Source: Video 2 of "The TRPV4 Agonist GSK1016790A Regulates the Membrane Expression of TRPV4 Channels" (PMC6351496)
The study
The authors use live TIRF microscopy, calcium imaging, BRET and surface biotinylation in HEK293 cells and human endothelial cells to study how TRPV4, a calcium-permeable cation channel, moves to and from the plasma membrane, and whether its agonist GSK1016790A affects this.

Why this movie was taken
It is part of the basic description of TRPV4 at the cell surface. HEK293 T-REx cells stably express TRPV4 tagged with Venus at its C-terminus; the text appears to use this movie as the control without agonist, but the caption does not state treatment. Greyscale brightness is Venus fluorescence, excited at 488 nm in a thin layer at the cell base, so it reports TRPV4 at or very near the plasma membrane. Single panel, opening with a text title card. Black arrows and text labels are the authors' annotations. Methods give acquisition at 10 Hz; the printed clock ends at 04:59 (units not printed, probably min:s). Scale bar 5 µm.

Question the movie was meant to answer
How does the TRPV4-Venus signal at the cell base behave over time, and do individual spots differ in how long they stay?

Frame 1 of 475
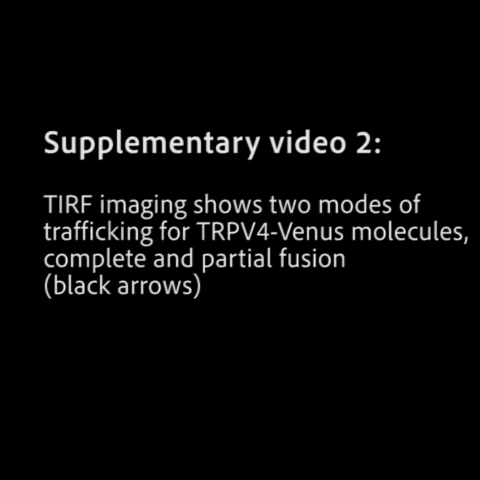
TRPV4 is a tetrameric, calcium-permeable cation channel, and how much calcium a cell can admit through it depends partly on how many channels sit in the plasma membrane. In general, such channels are assembled in the ER, pass through the Golgi and reach the surface in vesicles, while endocytosis retrieves them for recycling or degradation. These HEK293 cells stably express TRPV4-Venus, and TIRF excites only roughly the last hundred nanometres above the coverslip, so a spot could be a docked vesicle, a channel cluster already in the membrane or an endocytic carrier.

The experiment asks how long such spots persist. In complete fusion, a vesicle should flatten into the membrane and its channels spread sideways, so the spot disperses. In partial fusion, the pore would reseal and the vesicle would keep some or all of its channels, to linger or retreat. Because the Venus tag is on the cytosolic C-terminus, it does not directly sense the pore opening; a vesicle that merely visits and leaves, or bleaching, could also end a spot.

No cell is visible yet. The title card names complete and partial fusion, which is the authors' interpretation, so the resting state of the channel population remains to be seen.

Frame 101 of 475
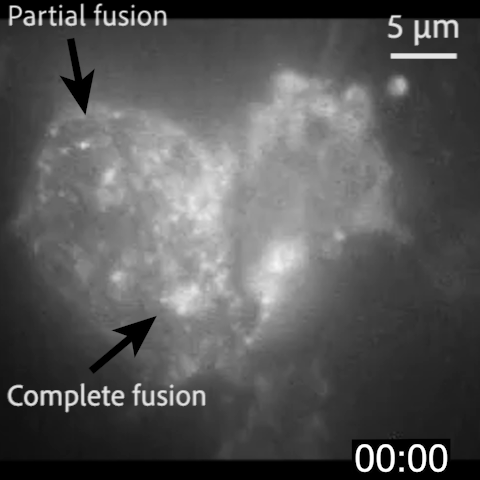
The resting cells already hold TRPV4 at or just beneath the basal membrane, in more than one form, before any trafficking can be judged. Two neighbouring HEK293 cells show an even Venus haze across their footprints, probably channels dispersed in the membrane plus some in ER lying close to it. On this haze the left cell carries many submicron spots, the size expected of diffraction-blurred vesicles or channel clusters, and they crowd toward its neighbour. The right cell is smoother, with a patch several micrometres long near the contact. That is far too large for one vesicle, so it is more likely crowded carriers, a channel-rich internal compartment, or membrane pressed closer to the glass, since TIRF brightness falls steeply with height.

The clock reads 00:00, so the arrows mark the authors' chosen sites, not fusion seen here. Whether the channels there spread, linger or retreat needs later frames.

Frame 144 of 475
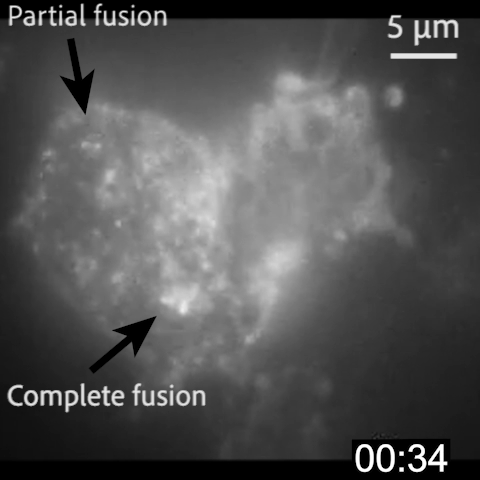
TRPV4 at the left cell's base is already turning over at two speeds, while the haze in both cells dims by about 5% instead of rising. Beneath the partial-fusion arrow, small spots brighten, shift and are replaced within roughly 10 to 15 s: two stand side by side from about 00:11 to 00:22, have lost their bright cores by 00:24, and a dim pair sits there at 00:34. Mid-cell, one spot appears around 00:23, is absent at 00:28, and one returns by 00:32 within about half a micrometre. This is too fast and too reversible for bleaching, and suits mobile carriers that approach the membrane and withdraw, probably along the cytoskeleton, though repeated brief fusion is possible. TRPM8, a related channel, also lingers in small domains near the membrane of HEK cells for 2 to 8 s at a time (PMC2952625).

The larger clusters, by contrast, hold their places throughout. The one at the complete-fusion arrow even gains a brighter core at its outer edge, so channels there are concentrating or moving closer to the glass, not yet dispersing. No spot is seen spreading into a halo, although the movie shows a new image only about once a second, so a faster spread could be missed. The right cell's patch loses about a fifth of its excess over the haze, smoothly, through bleaching or a small lift from the glass.

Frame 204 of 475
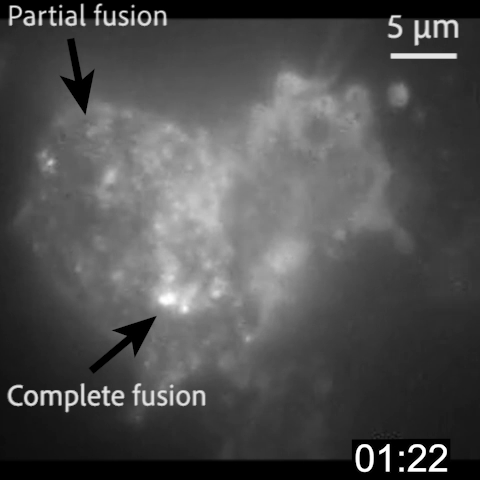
TRPV4 is accumulating at a second focus in the left cell's lower edge. The first core at the complete-fusion arrow stays bright, while a neighbour about 1.4 µm away brightens steeply between about 00:40 and 01:10 and overtakes it, so the cluster gains a focus and the original one has not moved. From about 01:06 another cluster strengthens beside it, toward the cell contact. The haze and the right cell's patch dim smoothly over the same time, so a field-wide focus or illumination change is unlikely. More probably, vesicles are being delivered or held there, though local membrane settling toward the glass could contribute. No spreading halo accompanies the gain, so complete fusion is not yet evident.

Beneath the partial-fusion arrow, residence is much shorter: the earlier pair fades, several sharp spots line the cell edge at 00:58, one stands out at 01:06, and none does by 01:14. The mid-cell spot lasts to about 00:47 and is gone by 00:50, whereas a larger cluster nearby persists throughout. Such disappearances fit withdrawal or partial fusion; dispersal in under a second is not excluded.

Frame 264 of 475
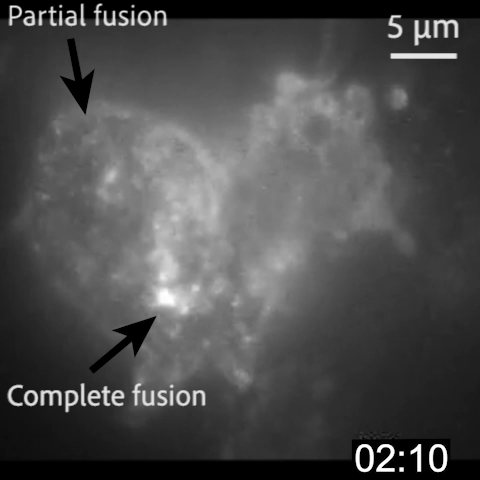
TRPV4 at the left cell's base is sorting into a few long-lived sites and many brief ones. The complete-fusion cluster stays bright for the whole 48 s, its core becoming one compact mass at the top of the display range, where small losses cannot be read, while the signal just inward of it strengthens by 02:10. Steady residence without a spreading halo suggests that channels are being held or resupplied there, perhaps in docked carriers or an endosomal cluster, rather than dispersing. The mid-cell cluster also persists.

The neighbouring cluster toward the cell contact, which had been strengthening, largely fades by 01:38 to 01:46, so that gain was transient. At the cell's outer side, a bright group weakens from about 01:27 to 01:36, a sharp spot stands there at 01:54, and it is gone by 02:10. Two spots close beneath the partial-fusion arrow are distinct at 01:33 to 01:36 and blur by 01:40, whereas one between the arrow and the mid-cell cluster holds from about 01:23 to 01:46. Carriers only a micrometre or two apart therefore stay for different times. Since stable clusters share the same illumination, bleaching alone cannot explain these losses; withdrawal or unresolved fusion can.

Spots also become clearer in the lower lobe, probably through carrier arrival or closer adhesion to the glass.

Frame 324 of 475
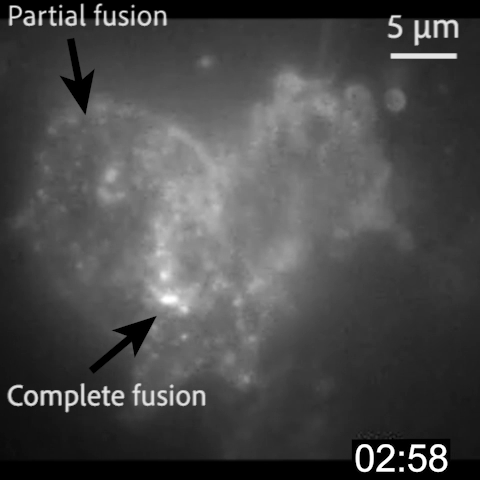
TRPV4 near the complete-fusion arrow is being redistributed within a long-lived cluster rather than released all at once. Its core stays compact and bright to about 02:34, then narrows by 02:58 into a flatter bar along the cluster's lower edge. Just inward, the broad signal thins, leaving one distinct spot by 02:50 that is still there at 02:58. Carriers moving, merging or separating within the cluster could produce this, and some channels may have entered the membrane or moved deeper. The core's shrinkage is compatible with gradual loss, but no outward-spreading halo identifies it as complete fusion.

A brief visit contrasts with this: about 2 µm from the partial-fusion arrow, a spot reaches full brightness within about a second at 02:21, the brightest small spot seen beneath that arrow so far. It stays sharp while its total signal roughly halves by 02:29, drops in one step to a softer, dimmer spot at 02:33, and is almost gone by 02:38. So sudden an arrival suits a loaded carrier entering the illuminated layer; the step could be withdrawal, partial fusion or a brief spread of some channels, but no ring of signal moves outward. The mid-cell cluster persists throughout, strengthening the case that residence depends on the individual structure, not bleaching alone.

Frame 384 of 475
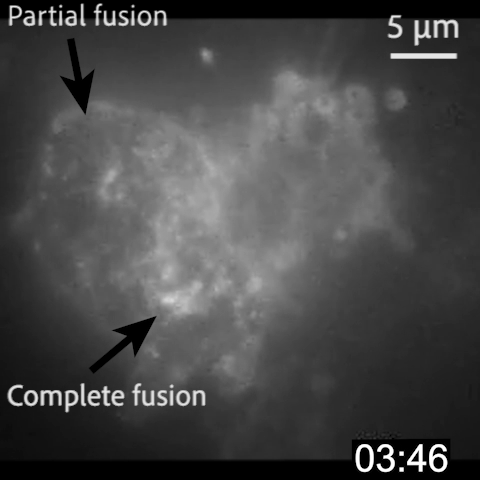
The TRPV4 store at the complete-fusion arrow loses much of its signal in one abrupt step. Its bar-shaped core dims only slowly to about 03:36, and the spot just inward, after fading by 03:30, brightens again at 03:32 to 03:36. Between 03:37 and 03:40 both drop together, along with a band about 3 µm wide that runs inward for about 8 µm and continues more weakly beyond. By 03:46 the core is a weaker, lumpy remnant.

Complete fusion of one vesicle should empty a single submicron spot and leave its channels, for a moment, spread in the membrane around it. Here a whole band fades within about 3 s and the membrane beside it does not gain, so the cluster looks wider only because its bright core has gone. A stretch of basal membrane lifting from the glass, or a large channel-rich compartment pulling away from it, fits better; many carriers fusing at once would be needed otherwise.

The right cell, the mid-cell cluster and the rest of the left cell show no such step, so focus, illumination and bleaching cannot explain it. The mid-cell cluster keeps its contrast. Beneath the partial-fusion arrow brief spots still come and go, one at about 03:19 and others between 03:28 and 03:41.

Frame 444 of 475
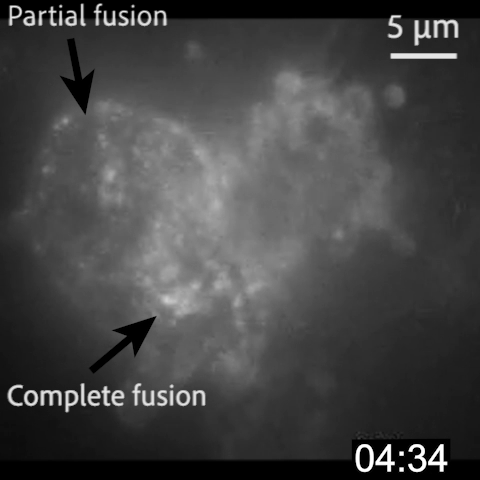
TRPV4 at the complete-fusion arrow has settled after its abrupt loss: the remnant stays a lumpy patch about 3 µm long with one compact bright spot, only modestly dimmer by 04:34. The loss was therefore partial. Channels released into fluid membrane would not be expected to stay this confined for 48 s, so many probably remain in carriers, an endosomal cluster or a tethered membrane domain. Just inward, a soft disc about 1.5 µm across marks where the distinct spot stood, and it fades slowly in place without widening much. That suits a compartment now lying deeper in the cell better than channels diffusing in the membrane.

Fresh spots meanwhile appear along the outer edge near the partial-fusion arrow, from about 04:18, and several line it by 04:26 to 04:34. Carriers still seem to be reaching the basal membrane late in the recording, although edge settling could contribute. The lower lobe dims by 04:34 as this edge sharpens, which argues against uniform focus drift or bleaching as the sole cause. The mid-cell cluster persists, rearranged.

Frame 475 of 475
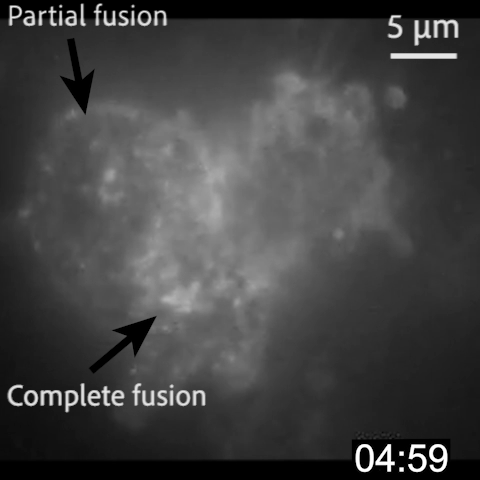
TRPV4 ends the recording with the same mix of brief visits and long-lived stores, but with less signal at the cell base. At the left cell's edge facing its neighbour, a spot appears near 04:39, is sharp from about 04:42, is brightest from 04:45 to 04:50 while it shifts by about half a micrometre, becomes irregular by 04:55 and has merged into soft haze by 04:57. A carrier that docked and then fused or withdrew fits this residence of roughly 15 s, but no clear spreading halo distinguishes the two. The edge spots near the partial-fusion arrow dim as well, yet a clump beside it is still visible at 04:59; fine detail softens across both cells in the last view, so slight defocus may exaggerate these losses.

The complete-fusion remnant stays confined and lumpy while its compact spot dims, and the disc just inward blurs away. The mid-cell cluster persists. Residence therefore differs between structures, from seconds to the whole five minutes. The haze has fallen smoothly by about a quarter in the left cell and nearly a third in the right since 00:00, and the long-lived mid-cell cluster has lost about a quarter of its contrast. Bleaching probably explains much of this shared decline, but net removal of channels cannot be excluded, and nothing here proves either fusion mode.

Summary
TRPV4's calcium-entry capacity depends partly on how many channels occupy the plasma membrane, a number set by vesicle delivery and endocytic retrieval. At the base of these HEK293 cells, TRPV4-Venus forms a diffuse haze, probably membrane channels plus nearby ER, with small spots and micrometre-scale clusters on it. Small spots come and go within seconds to tens of seconds; among those in the left cell that last at least 3 s, half stay less than about 7 s. The cluster at the complete-fusion arrow instead gains a second focus by about 01:10, stays compact and bright to about 02:34 and narrows by 02:58. Between 03:37 and 03:40 its core and a band running inward lose signal together, without a gain beside them. The remnant persists, dimmer, to 04:59, as does a rearranging mid-cell cluster. The neighbouring cell's large patch fades smoothly throughout. The haze falls by about a quarter to a third. Bleaching probably accounts for much of that, and net removal for an unknown share.

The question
The movie answers this partly. It clearly shows that TRPV4-Venus structures differ in residence: the spots beneath the partial-fusion arrow at 00:34 are gone by 02:10 (frames 144 and 264), whereas the mid-cell cluster is present at 00:34, 02:10, 03:46 and 04:59 (frames 144, 264, 384 and 475). Overall, the signal is dynamic with a steady net loss; another untreated recording from the same study also dims, its brightest regions by about a quarter. The fusion modes are not established. Averaged over 58 spot losses, the surrounding ring did not brighten, so no spreading halo is evident. New images come only about once a second, so faster dispersal could have been missed, and withdrawal can mimic partial fusion. The loss at the complete-fusion arrow is too extended, at about 3 by 8 µm, to be one vesicle emptying.

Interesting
The abrupt loss at 03:37 to 03:40 involves a whole band, while the mid-cell cluster and the other cell show no step. Local lifting of the basal membrane, or retreat of a large channel-rich compartment, would explain it. I am confident of the step, but not of its cause. A membrane dye in the same TIRF layer, with Golgi or Rab11 markers, would separate the two.

The left cell's cluster at the complete-fusion arrow gains and reshapes in one place over minutes before this. It may be a delivery hotspot or an endosome held near the membrane. I am moderately confident of local retention, but not of its identity. A pH-sensitive tag on an extracellular TRPV4 loop, imaged with Rab11 and clathrin markers, would separate inserted channels from internal ones.

The two neighbours differ: the left is rich in spots, while the right is smoother and its patch loses about two thirds of its excess over the haze by the end. Expression, adhesion or trafficking activity could differ. The contrast is clear, its cause uncertain. A membrane dye in TIRF plus confocal sections across many cells would test this.

The lower lobe's spots become clearer by 02:10, then soften, without a measurable advance of its edge. Local adhesion may bring TRPV4 toward the glass, or carriers may enter a protrusion. Confidence is low, as it could belong to another cell. A membrane marker with paxillin, and microtubule disruption, would help distinguish these.

